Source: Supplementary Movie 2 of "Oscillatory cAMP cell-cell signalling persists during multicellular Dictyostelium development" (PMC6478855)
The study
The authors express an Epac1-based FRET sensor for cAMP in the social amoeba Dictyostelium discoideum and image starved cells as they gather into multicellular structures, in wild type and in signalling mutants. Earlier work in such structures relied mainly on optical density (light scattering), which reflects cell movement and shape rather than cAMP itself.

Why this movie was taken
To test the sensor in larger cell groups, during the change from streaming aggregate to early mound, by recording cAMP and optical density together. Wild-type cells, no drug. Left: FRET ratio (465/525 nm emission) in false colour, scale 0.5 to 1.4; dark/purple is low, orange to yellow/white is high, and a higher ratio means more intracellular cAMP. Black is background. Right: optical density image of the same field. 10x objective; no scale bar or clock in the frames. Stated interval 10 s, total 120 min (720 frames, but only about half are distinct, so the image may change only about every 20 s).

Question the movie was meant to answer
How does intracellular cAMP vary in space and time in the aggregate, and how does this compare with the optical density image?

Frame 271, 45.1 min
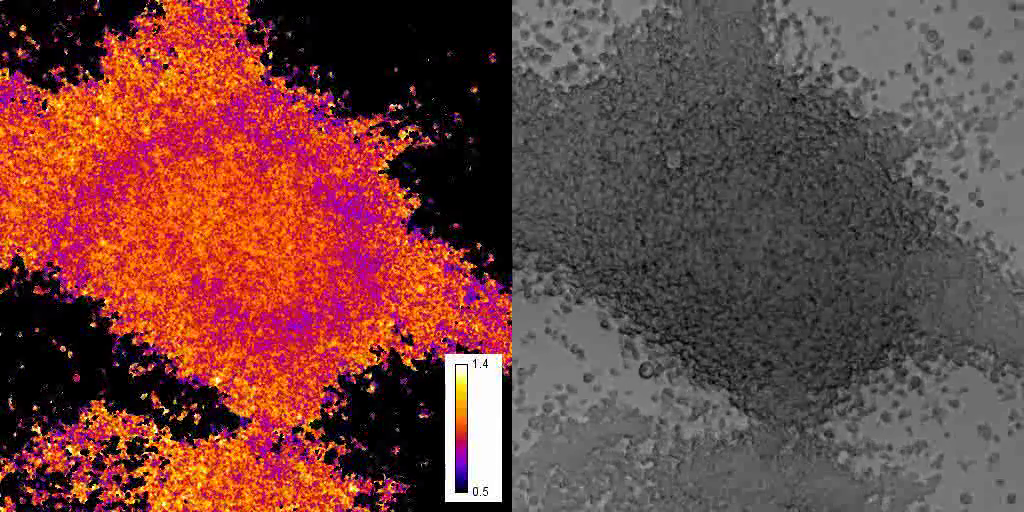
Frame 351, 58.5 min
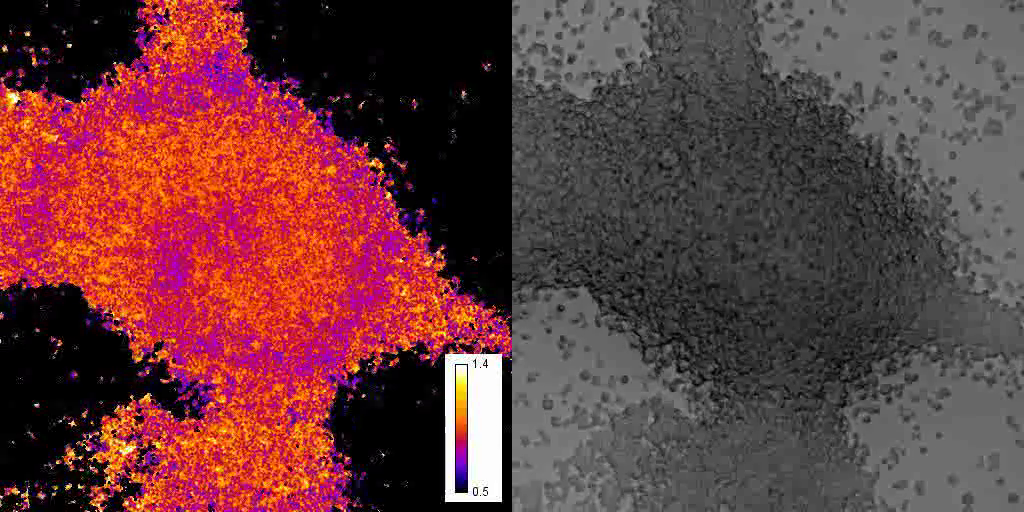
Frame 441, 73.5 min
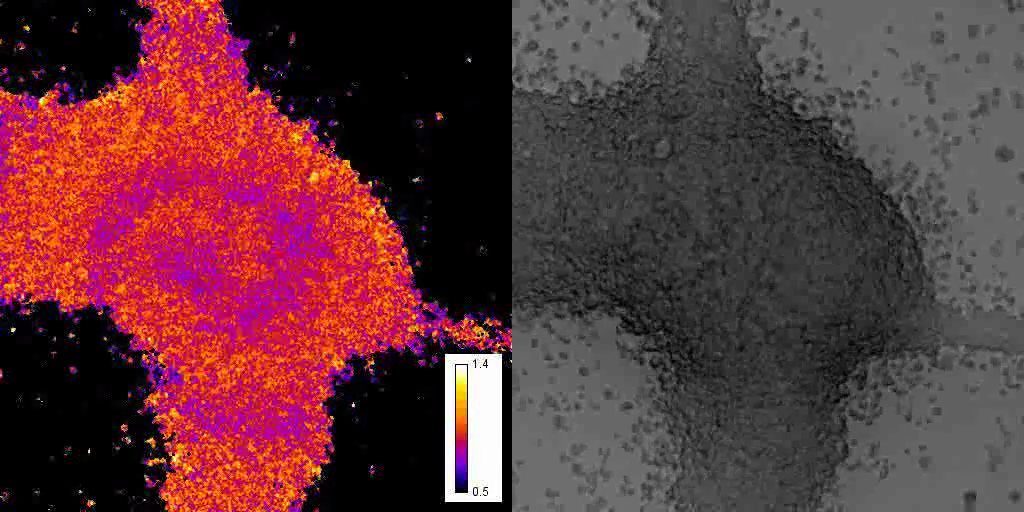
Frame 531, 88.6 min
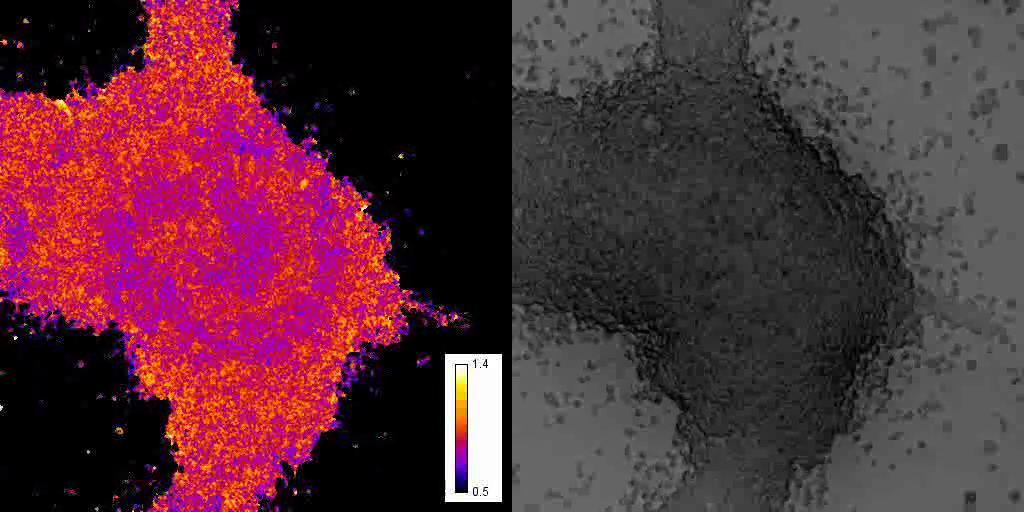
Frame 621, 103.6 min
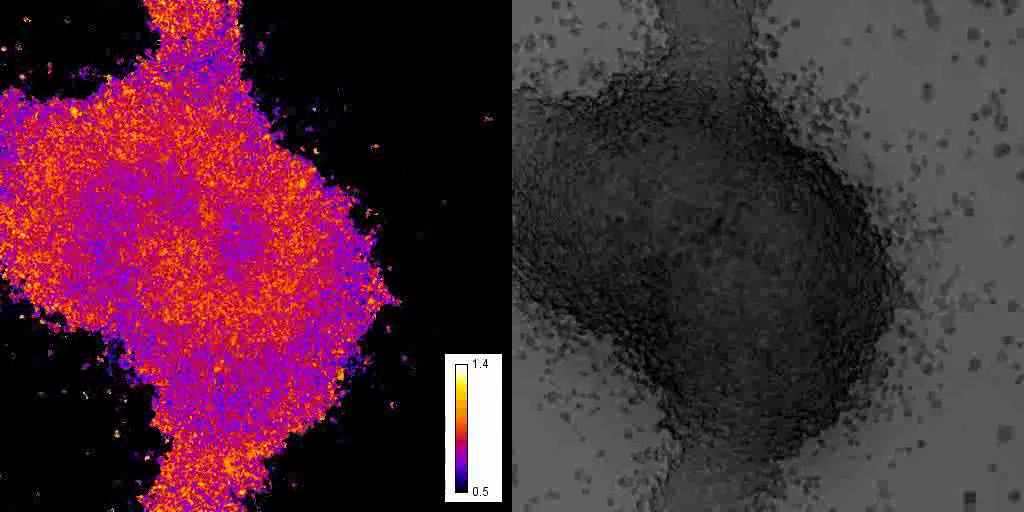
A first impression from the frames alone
The two halves of one mound run at different wave rates for about 20 min, then a slower orderly spiral returns. Seen (notes): from about 69 min the rhythm is uneven. From about 80 to 92 min crests in the lower mound come every 1.8-2.0 min, while fewer separate crests appear in the upper mound, and strong and weak pulses alternate in places. A steady arm of about 2.25-2.3 min then returns, with its centre slightly nearer the feeding sheet. Established: one fixed rotor should drive all well-coupled tissue 1:1, so a rate mismatch needs wave failure, a moving core or a second rotor. Inference: simple drift toward the feeding sheet should raise the crest rate on that side, but the faster side was the lower mound. Conduction failure in unrecovered cells, or a short-lived second tip later removed, therefore fits better. The slower final period suggests the cells found a recovery limit rather than continuing to speed up.

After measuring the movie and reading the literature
One mound briefly loses its shared signal rhythm
In one slime-mould mound the rotating chemical signal sped up and was disturbed twice, so some regions counted one or two fewer beats of about fourteen, before one slower spiral paced the whole mound again; why this happened is untested.

Untested first: the cause. Showing that outer cells had not recovered would need excitability data, and the order of events found here is partly against that idea.

A Dictyostelium mound is paced by a rotating cAMP wave, and one rotor should give every region the same number of waves. In the quiet parts of this movie it does: 10.0 cycles above and below at 95-118 min, 11.4 in both at 30-59 min.

Between 66 and 95 min it does not. In this one mound the lower part passes 14.2 cycles, the upper a patchy 13.2, the streams about 12. Trough counts give 14 and 13. A wider filter and the green channel agree, apart from one right-hand region. Optical density supports the stream deficit and gains about 0.85 cycle, lower over upper, after 86 min, but its upper-region median, 14.1, does not show the difference. The lower stream also ran slow at 30-59 min, and some of the upper mosaic may be phase slips.

The first reader's mismatch is real but needs correcting. The fast zone is the lower mound plus inner left and upper left; the slow zone is rim, streams and part of the top. The halves differ only from about 86 min, for 5-8 min: 1.8 min below, about 3 min above. Amplitudes are uneven, but strict alternation is weak.

The spiral's period fell from 2.5 to 1.8 min. Its tip was steady until 69 min, often lost at 69-77, single and fast at 77-82, and often lost again at 84-93. One tip then returned about 47 px to the left at 2.3 min. Extra defects peak at 82-92 min, although the detector also finds some in quiet times. No lasting second rotor was found.

Two causes remain about equal. Overspeed fits the fast single tip and the close-packed waves that merged outward. Core instability first fits the tip loss at 69-77 min, when the period was only 2.2-2.3 min, a rate later carried everywhere; left tissue even followed 1.84 min for a time. A fixed rate limit is therefore not supported.

Repeats: 1 of 3 mounds in Movie 8 is suggestive, weakly by trough counts; four other movies gave no test.

The source paper mentions complex changes in wild-type mounds without measuring them, and Fig. 1c stops at 60 min. PMC10027319 already describes acceleration and core instability leading to multi-armed spirals. What remains new is regional beat loss followed by one slower single-armed spiral, in one mound.

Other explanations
B. Core instability first, lost beats a by-product (0.4). For: tip loss at 69-77 min precedes the fastest rhythm and the upper-lower difference; 1.97 negative and 1.43 positive defects per frame at 82-92 min; PMC10027319 describes such disintegration. Against: the single tip at 77-82 min was already fast, and counts also step at 160 px and beyond. Short-lived extra tips are compatible with it but were not individually traced.
C. A lasting second rotor (0.05): ring winding at 56-88 px is -1 or 0, with -2 in one frame. Caveat: rings used an interpolated centre, so zeros are not informative.
D. Drift of one core (0.03): 47 px against 128-199 px wavelengths is too little for a lasting 1-2 cycle difference, and is leftward.
E. Noise, phase-slip or colour-map artefact as the whole effect (0.06): cannot explain uniform quiet windows, but may shape the upper mosaic; the optical density upper median counts in its favour.
F. Depth or 3D scroll movement in widefield (0.06): untested.

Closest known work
Nearest, opened: PMC10027319. Same: tip rotation speeds up (5.5 to 3.5 min) as the core contracts, waves slow as period shortens, then the singularity becomes unstable and signalling disordered. Different: it ends there in a multi-armed spiral at an unchanged wave rate (about 3.3 min). Left as new: in this one mound a single-armed spiral returns, slower (1.8 to 2.3 min), with 1-2 beats lost by region.
PMC6345914 (opened): loose mounds 2.47 min, tight mounds 4.70 min; no regional mismatch in the passages read.
PMC6478855 (source, opened): complex changes mentioned, not measured.
PMC4935945 (abstract only): Wenckebach block and self-terminating spirals in cardiac models.
Siegert and Weijer 1995: known only as cited; not opened.

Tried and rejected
Lasting second rotor. Doppler drift. Strict alternans. Duplicate frames. Colour-map artefact as sole cause. A fixed recovery limit: the first disturbance began at 2.2-2.3 min, a rate later carried 1:1. Also dropped: the match between the final period and the streams' mean period, since that mean includes the lost beats and proves little. A first tip-linking attempt crashed and was rerun. Rings on an interpolated core give false zero winding, so they were not read as target waves.

